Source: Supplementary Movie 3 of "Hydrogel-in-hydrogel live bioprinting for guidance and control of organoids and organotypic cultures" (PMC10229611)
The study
The authors use a two-photon laser to crosslink photosensitive polymers into solid hydrogel shapes inside gels that already contain living organoids or tissue explants, and examine how the cultures behave near these shapes.

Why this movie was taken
It belongs to the lung part of the study. Lung epithelium from wild-type CD-1 mouse embryos (E12.5) was stripped of mesenchyme, and distal pieces with at least one bud tip were grown in Matrigel drops with FGF10 and CHIR99021. After 24 h of culture, circular hydrogel pillars were printed close to bud tips (8-arm HCC-PEG in the text and movie legend; one figure legend says gelatin). Single-panel bright-field time-lapse, with no fluorescent marker. The text describes imaging over 3 days and shows snapshots 5 h apart; the movie's frame interval is not stated and no clock is printed. No structures are labelled in the frames. Scale bar 200 µm.

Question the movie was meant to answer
How does the growing lung epithelium behave over time in the presence of a printed pillar, and does its shape change near it?

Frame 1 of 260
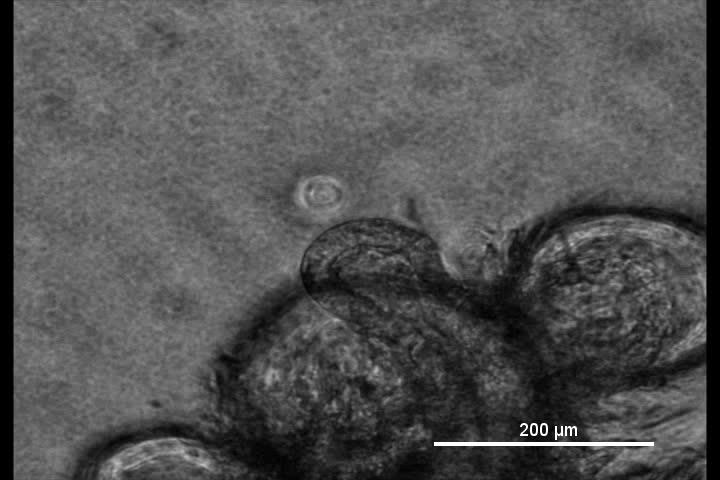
This is embryonic mouse lung epithelium growing without its mesenchyme. In the intact lung, distal bud-tip progenitors divide and extend toward FGF10 secreted by the mesenchyme, which also helps, with smooth muscle and matrix, to decide where a tip widens and splits. Here FGF10 is supplied throughout the medium, CHIR99021 inhibits GSK3 and so activates Wnt/β-catenin signalling to sustain the progenitors, and Matrigel provides a laminin-rich, deformable support. Growth therefore has no built-in directional source, and such stripped epithelium is known to branch on its own with these two factors (PMC8026475). The printed pillar adds a local, probably stiffer obstacle. The experiment asks whether an advancing bud stops, pushes the pillar, deflects or folds around it.

The explant has already formed several rounded buds after its first day in culture. The sharply focused one, about 130 µm wide, has a smooth, continuous outer edge and an inner contour some 25–30 µm deeper, consistent with a polarised epithelial wall around a lumen. Larger, darker lobes lie beneath and beside it, partly at other depths. The ringed disc about 40 µm across is probably the pillar, though it is unlabelled; the pillars in the study's stained lung cultures are of similar size, 30–40 µm. It is not centred on the bud's tip but lies off one shoulder, about 40 µm to the side of the apex, above the underlying lobe. A gel-filled gap of roughly 10–15 µm still separates them, and the tip is evenly convex, with no indentation or cleft: this is the shape before contact.

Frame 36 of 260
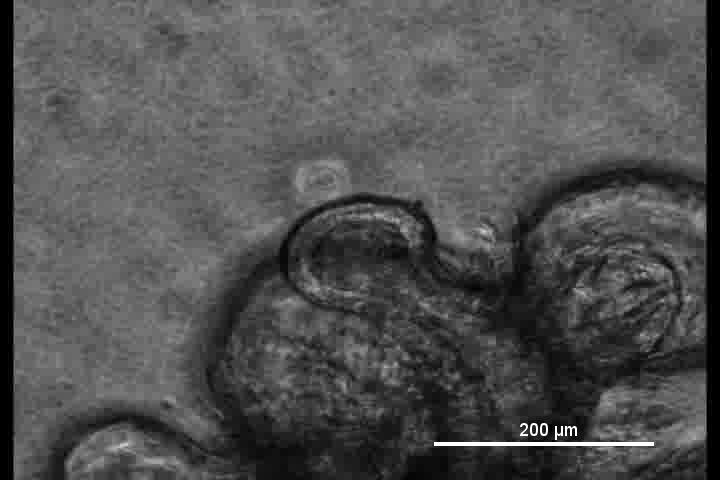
The explant is expanding into the Matrigel, and the bud facing the pillar has nearly closed the gap. Its tip advances at a steady pace, about 20 µm in all, while the bud widens from roughly 130 to 140 µm, mostly on the pillar side. The neighbouring large bud rises even further, about 30 µm, so growth is general, as expected with FGF10 everywhere. Division probably adds wall area while luminal fluid may help inflate the buds; the wall and lumen of the pillar-facing bud now stand out more clearly, though a focus shift may contribute.

The presumed pillar shifts about 12 µm away, also steadily, so it starts to move before the bud visibly touches it. Faint specks elsewhere in the field stay within a micrometre or two of their lines of advance, so stage drift is not the cause; but they may lie at another depth and cannot show whether the gel around the pillar moves. The bud is therefore probably pushing it, through gel compressed between them or through contact at another depth, although tilting of the pillar or gel swelling could also contribute. The tip remains evenly convex: no dent, cleft or deflection yet.

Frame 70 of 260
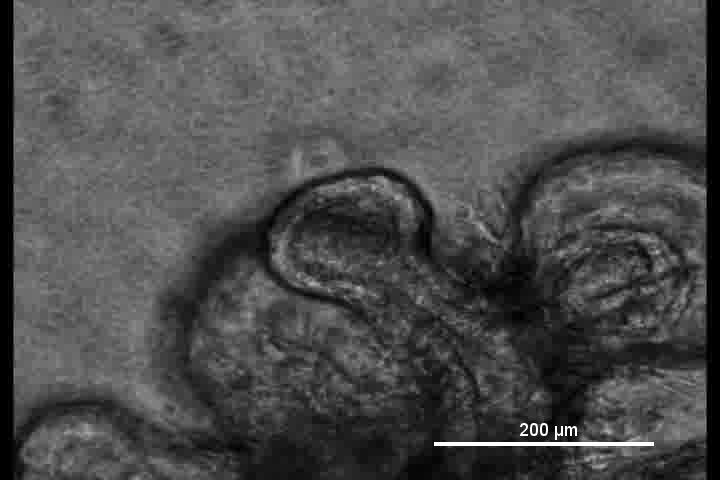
The explant keeps inflating and lengthening, and the pillar-facing bud now carries its first small local change of shape. Its tip advances at an even pace, about 25 µm in all, and its flank spreads sideways over the lobe beneath. The bud's near wall now runs on into a clearer stalk, so wall and lumen seem to be extending together, though refocusing may help reveal this. The neighbouring bud and underlying lobe each expand by about 25 µm, so growth remains general.

The presumed pillar moves a further 15 µm or so ahead of the bud with no matching shift of the field, which strengthens the pushing interpretation. It also fades and its base meets the bud outline, consistent with contact, tilting or overlap in depth. The adjoining shoulder is flatter and the apex lies slightly farther from the pillar. Local resistance could redirect expansion this way, but uneven growth could too. No dent or cleft has formed.

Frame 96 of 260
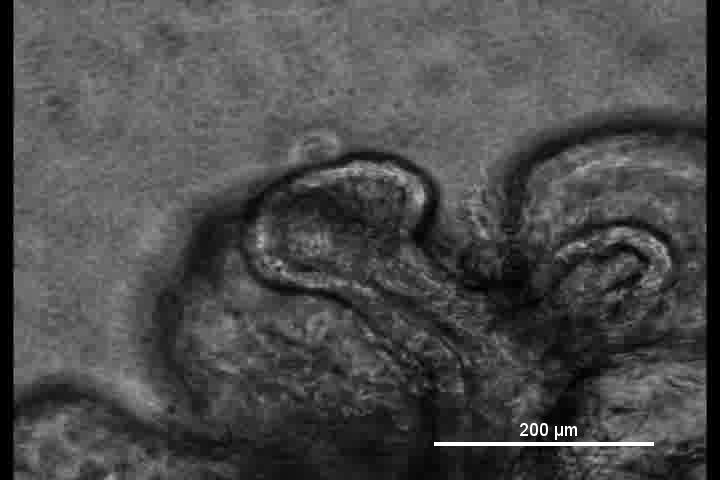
The pillar-facing bud now grows more sideways than forward, and its flattened shoulder has lengthened into a broad slope beside the presumed pillar. The tip keeps advancing, but only about 15 µm, while the bud widens from roughly 147 to 175 µm. Most of the gain is on the flank over the underlying lobe, with only a few micrometres on the opposite side. The lumen stretches with it, so the whole hollow bud is changing shape, while the stalk stays narrower.

The presumed pillar moves only about 7 µm, less than the tip, and its base now sits against the slope. It may be resisting more as gel between them is squeezed out or compressed, with new wall area and perhaps luminal pressure directed to either side. But the large neighbouring bud also expands, by about 15 µm, and buds in uniform FGF10 can widen before splitting without any obstacle. The two rounded shoulders could precede bifurcation, but the outer wall has no cleft yet.

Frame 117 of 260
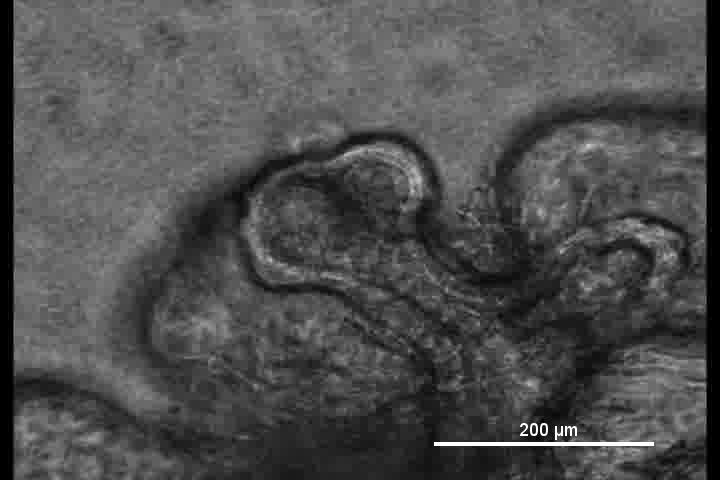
The pillar-facing bud begins to fold into two lobes, with the indentation at the presumed pillar. A faint kink appears under the pillar early in the interval, then the long slope turns concave, reaching a depth of about 8 µm by the end. The lobe beside the pillar advances about 18 µm, but the wall against the pillar moves only about 10 µm, the same as the pillar itself. The pillar is therefore probably yielding, but too little to keep up with the free wall. The notch does not sit at the pillar's centre: it lies under the half nearer the advancing lobe, about 10–15 µm off. The inner contour bends inward too, and a darker band partly separates two rounded chambers, so the whole epithelial wall appears to be folding.

In intact lung, smooth muscle can help stabilise such a cleft; with mesenchyme removed, the pillar may supply local restraint while growth expands either side. Mesenchyme-free buds can also split unaided (PMC8026475), and the notch lies close to the middle of the widened bud, where an unaided split might also form. The position match therefore supports, but does not prove, pillar-induced folding. The larger neighbouring bud still expands by about 25 µm without a comparable notch.

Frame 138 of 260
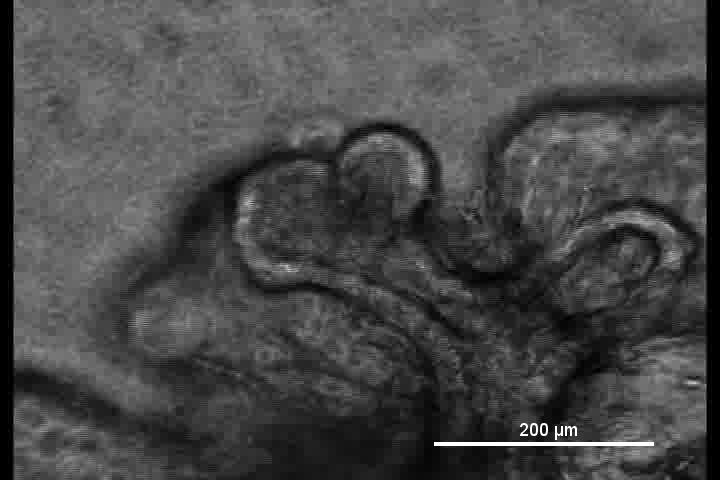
The bud's shallow fold is now a true cleft separating two daughter lobes, and its base stays beside the presumed pillar. The notch sharpens first; then the lobe on the far side swells from a flat slope into a dome. The more advanced lobe gains about 9 µm and becomes nearly circular, while the notch and pillar move only a few micrometres. The cleft therefore deepens mainly because free epithelium grows past a nearly stationary wall, not because that wall is pulled inward. A dark band running inward from the notch suggests that the two chambers are dividing at their tips, while they probably still share a lumen at the stalk.

This strengthens the case for local restraint, with growth and luminal pressure expanding the free wall. However, the underlying lobe, away from the pillar, also advances about 18 µm and narrows into a distinct rounded tip with a slightly concave flank. Mesenchyme-free epithelium is thus reshaping elsewhere too, so the pillar may position the cleft without being needed to start branching.

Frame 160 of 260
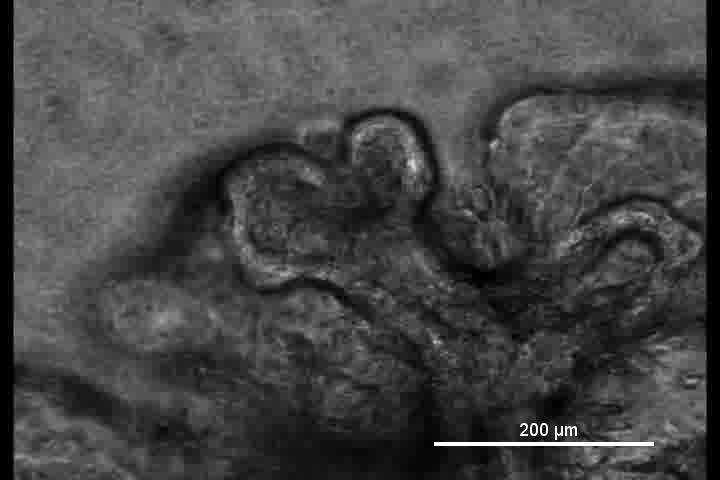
The pillar-facing bud is moving from a folded tip to two separate daughter tips, with the presumed pillar now seated in the cleft between them. Both lobes advance throughout the interval, by roughly 12–15 µm each, in diverging directions. The far lobe swells away from the pillar, while the other lobe extends past it and acquires a narrower neck. Late in the interval the narrow notch opens to about the pillar's width, and the far lobe's wall curls inward around it.

The pillar shifts only a few micrometres, partly sideways into the cleft, so the cleft again deepens mainly by outgrowth on either side. The widening gap fits epithelium wrapping around a solid object, probably driven by new wall area, perhaps with luminal pressure. The lobes still join at a common stalk, so their lumens are probably connected. In the study's stained cultures a pillar can likewise sit in such a cleft, with a thin wall curving under it and an open lumen behind.

The underlying lobe advances about 20–25 µm without splitting, so growth remains vigorous away from the pillar. That contrast favours local positioning of the cleft, but one bud without a pillar-free control cannot exclude spontaneous bifurcation.

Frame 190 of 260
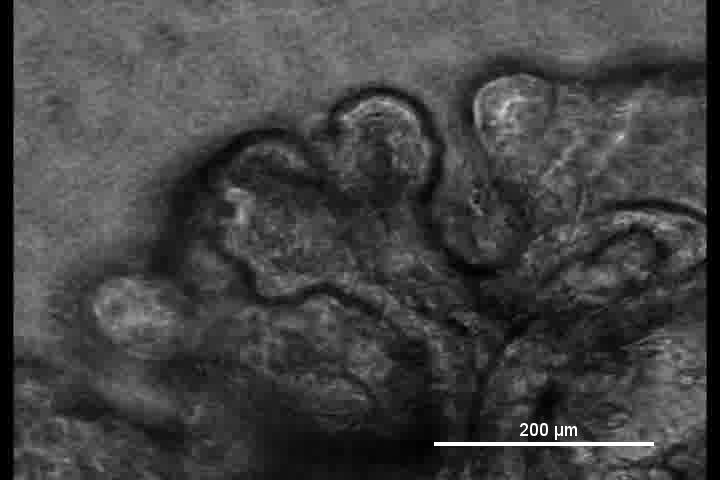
The pillar-facing bud is now growing as two daughter branches, and their walls are closing in on the presumed pillar from both sides. Midway through, the wall at the base of the cleft comes into view as a smooth cup beneath the pillar, as expected if one continuous epithelium lines it; a focus change may help reveal this. The near lobe extends fairly steadily by about 20 µm and, mostly late in the interval, swells from roughly 85 to 103 µm wide, largely toward the pillar. The far lobe advances more modestly, by about 13 µm, and extends partly out of focus. The cleft mouth narrows and the near lobe comes to hide part of the pillar, whose rim remains traceable on the far lobe's side, so it may be gripped between the lobes or simply overlapped in depth.

The large neighbouring bud, away from the pillar, also pushes out a rounded tip about 70 µm wide from its corner, set off by a shallow step. FGF10-driven growth can evidently reshape epithelium here without a visible obstacle, which weakens the earlier contrast with pillar-free buds. The crease between this bud and the near lobe also keeps its base almost still while both tips advance. Differential outgrowth therefore seems general, with the pillar more probably setting where one cleft forms.

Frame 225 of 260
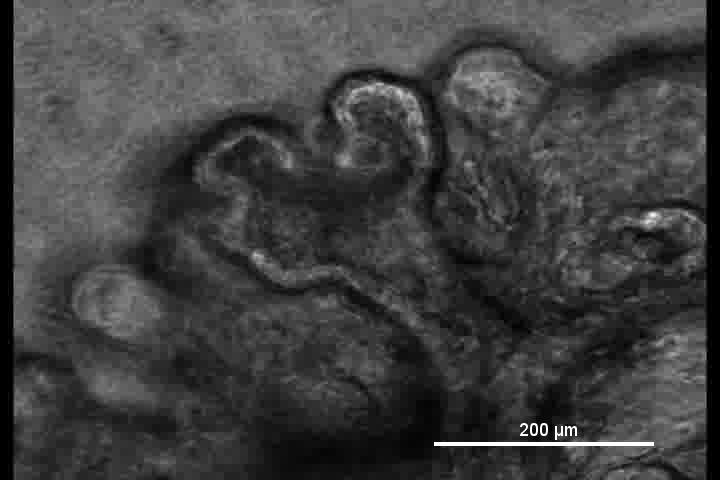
The two daughter branches keep growing past the presumed pillar, which probably still sits in the cleft between them. A thin curved rim with a darker body beside it stays in the mouth, continuous with the pillar's rim seen earlier, and fades only near the end of the interval. It lies against the near lobe, whose inner contour bends in beside it and curls into a hook lower down; the far lobe's wall turns in opposite. Part of the rounded pocket may thus be the pillar's own outline, and sharper focus may exaggerate the curl, but near lobe and pillar do seem pressed together or overlapped in depth. Each tip advances about 12–15 µm, and the far one also swings sideways, so the mouth is roughly 25–35 µm wide. Below the pocket the tip cavities still appear to join one broad lumen.

The near lobe broadens slightly, while the neighbouring bud's tip advances about 27 µm, swells from roughly 74 to 97 µm and nearly touches it. Fine streaks have lain in the crease between them since the start, before the buds were close; they could be Matrigel wrinkling or residual mesenchymal cells, which can persist after stripping (PMC8026475). Crowding at the tips suggests that neighbours constrain each other as well. The underlying lobe's tip also advances about 18 µm: growth remains general, with local obstacles probably shaping where it goes.

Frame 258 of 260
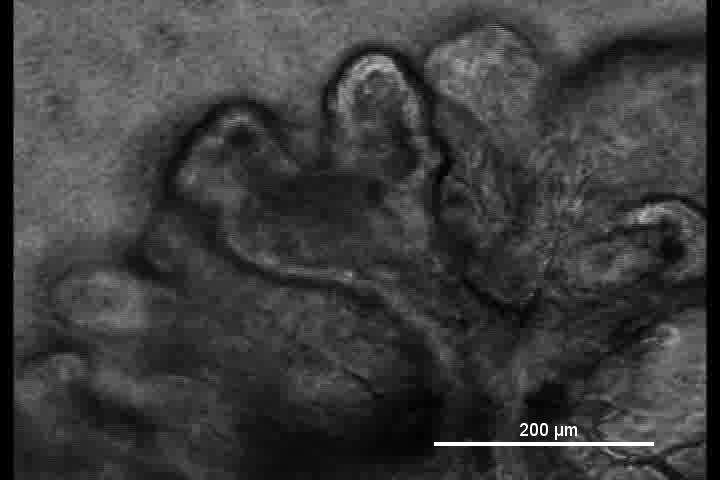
The two daughter branches lengthen on either side of the cleft and their shared lumen broadens, so the bud keeps its fork as it grows. The near tip advances steadily by about 22 µm and the far one by about 15 µm, the latter also swinging outward. The cleft base hardly moves, so the cleft still deepens by outgrowth.

The hooked walls have now straightened and the pocket opens into a wide V; epithelium is therefore not progressively wrapping the pillar. The kinked wall of the stalk also smooths into a broad arc, which could be slack epithelium unfolding as the lumen fills, though focus changes may contribute. The pillar's rim has faded and the pillar cannot be made out, so continued contact is uncertain.

The near lobe narrows markedly just behind its tip, from about 90 to 65 µm, and its opposite flank kinks where the swelling neighbour crowds it, so neighbouring buds probably constrain it too. A small hollow tip, about 35 µm across, also becomes distinct between the far branch and the underlying lobe, with no visible obstacle: budding continues away from the pillar, although focus may help reveal it. Overall, the cleft first formed at the pillar, but without a pillar-free control, causation remains inferred.

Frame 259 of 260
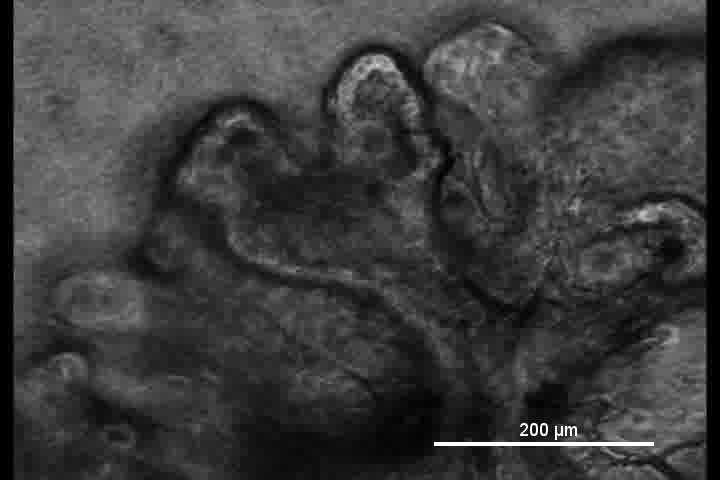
The explant does not visibly change shape over this single frame step. Both daughter tips, the base of the cleft between them and the broad shared lumen stay in place, and the neighbouring bud still lies against the near lobe's kinked flank. The finer texture now visible in the walls and lumens is not new cell organisation: the preceding frame is a blend of two successive pictures, and this one is a single picture.

This fits the slow pace of the process: the movie holds each picture for several frames, and tips have been gaining only about 10–20 µm over tens of frames, as expected if division and luminal filling drive the remodelling rather than abrupt contraction. The fork shows no sign of collapsing or rounding back up. The long paired streaks beside the near lobe are clearer, and could be pleated epithelium, wrinkled Matrigel or residual stromal cells. The pillar still cannot be identified in the cleft, so this frame adds nothing on whether it is needed to maintain the fork.

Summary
Mesenchyme-free embryonic lung epithelium grows here as hollow buds in Matrigel. FGF10 throughout the medium and Wnt activation by CHIR99021 support growth, while cell division and perhaps luminal pressure expand the walls. No interval or clock is given, so times are frame numbers; each picture is held for several frames, so the 260 frames contain only about 60 different pictures, and growth between them is fairly steady.

At frame 1 a smooth, convex bud lay just short of the presumed pillar, which stood off one shoulder rather than at the tip. By frame 70 the bud had advanced to apparent contact, and the pillar shifted ahead of it. By frame 96 the bud had widened sideways and its shoulder had flattened into a slope beside the pillar. From about frame 104 that slope turned concave, about 8 µm deep at frame 117 and about 20 µm by frame 138, when it was a cleft between two lobes. The cleft base then stayed nearly still while both lobes grew past it, forming diverging daughter branches with the pillar's rim still traceable in the cleft until about frame 225. By frames 258–259 the cleft had opened into a wide V, the near branch had narrowed, and the branches still shared a broad lumen. Neighbouring buds enlarged throughout, and some produced new tips.

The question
The bud keeps growing when it meets the presumed pillar: it apparently pushes it, flattens, folds, and divides into two branches on either side. Its shape therefore does change near the pillar. Frames 96, 117 and 138 show this best, with flattening and then a cleft at the pillar; frames 160–259 show the fork persisting as it grows. The study's stained cultures agree with this reading: pillars sit in clefts between lobes, lined by a thin epithelial wall.

The movie answers the first part clearly and the cause only partly. Local restraint fits the position and order of events, but the notch lies 10–15 µm off the pillar's centre and close to the middle of the widened bud, pillar-free tips also reshaped, and such epithelium branches unaided in these factors (PMC8026475). This is one bud without a control, the pillar is unlabelled, and it cannot be made out at the end.

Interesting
First, the presumed pillar moved roughly 50 µm by frame 138, starting before visible contact, while the field as a whole did not drift. The bud may exert measurable force, although tilting or gel swelling could contribute, and the still specks may not lie in the gel at that depth. Confidence is moderate. Labelled pillars of known stiffness, with beads in the gel, would test it; draining the lumen would test the role of pressure.

Second, the underlying lobe (by frame 138), the large neighbour (by frame 190) and a small tip beside the far branch (by frame 258) each formed without a visible obstacle. Broad epithelium may select new tips itself. The shapes are clear, but the mechanism is a guess. SOX9 and EdU staining would show whether progenitors or division concentrate there, and pillar-free controls would give the spontaneous rate.

Third, the fork persisted as its cleft widened, despite the removal of the mesenchyme. The authors likewise report no fusion of tips after three days with pillars. Basement membrane, slower local growth or the wall thinning seen against pillars in the stained cultures might stabilise the cleft, but an unseen pillar or leftover stromal cells might too. Confidence is low. Removing the pillar after cleft formation, with laminin staining and three-dimensional imaging, would separate these.

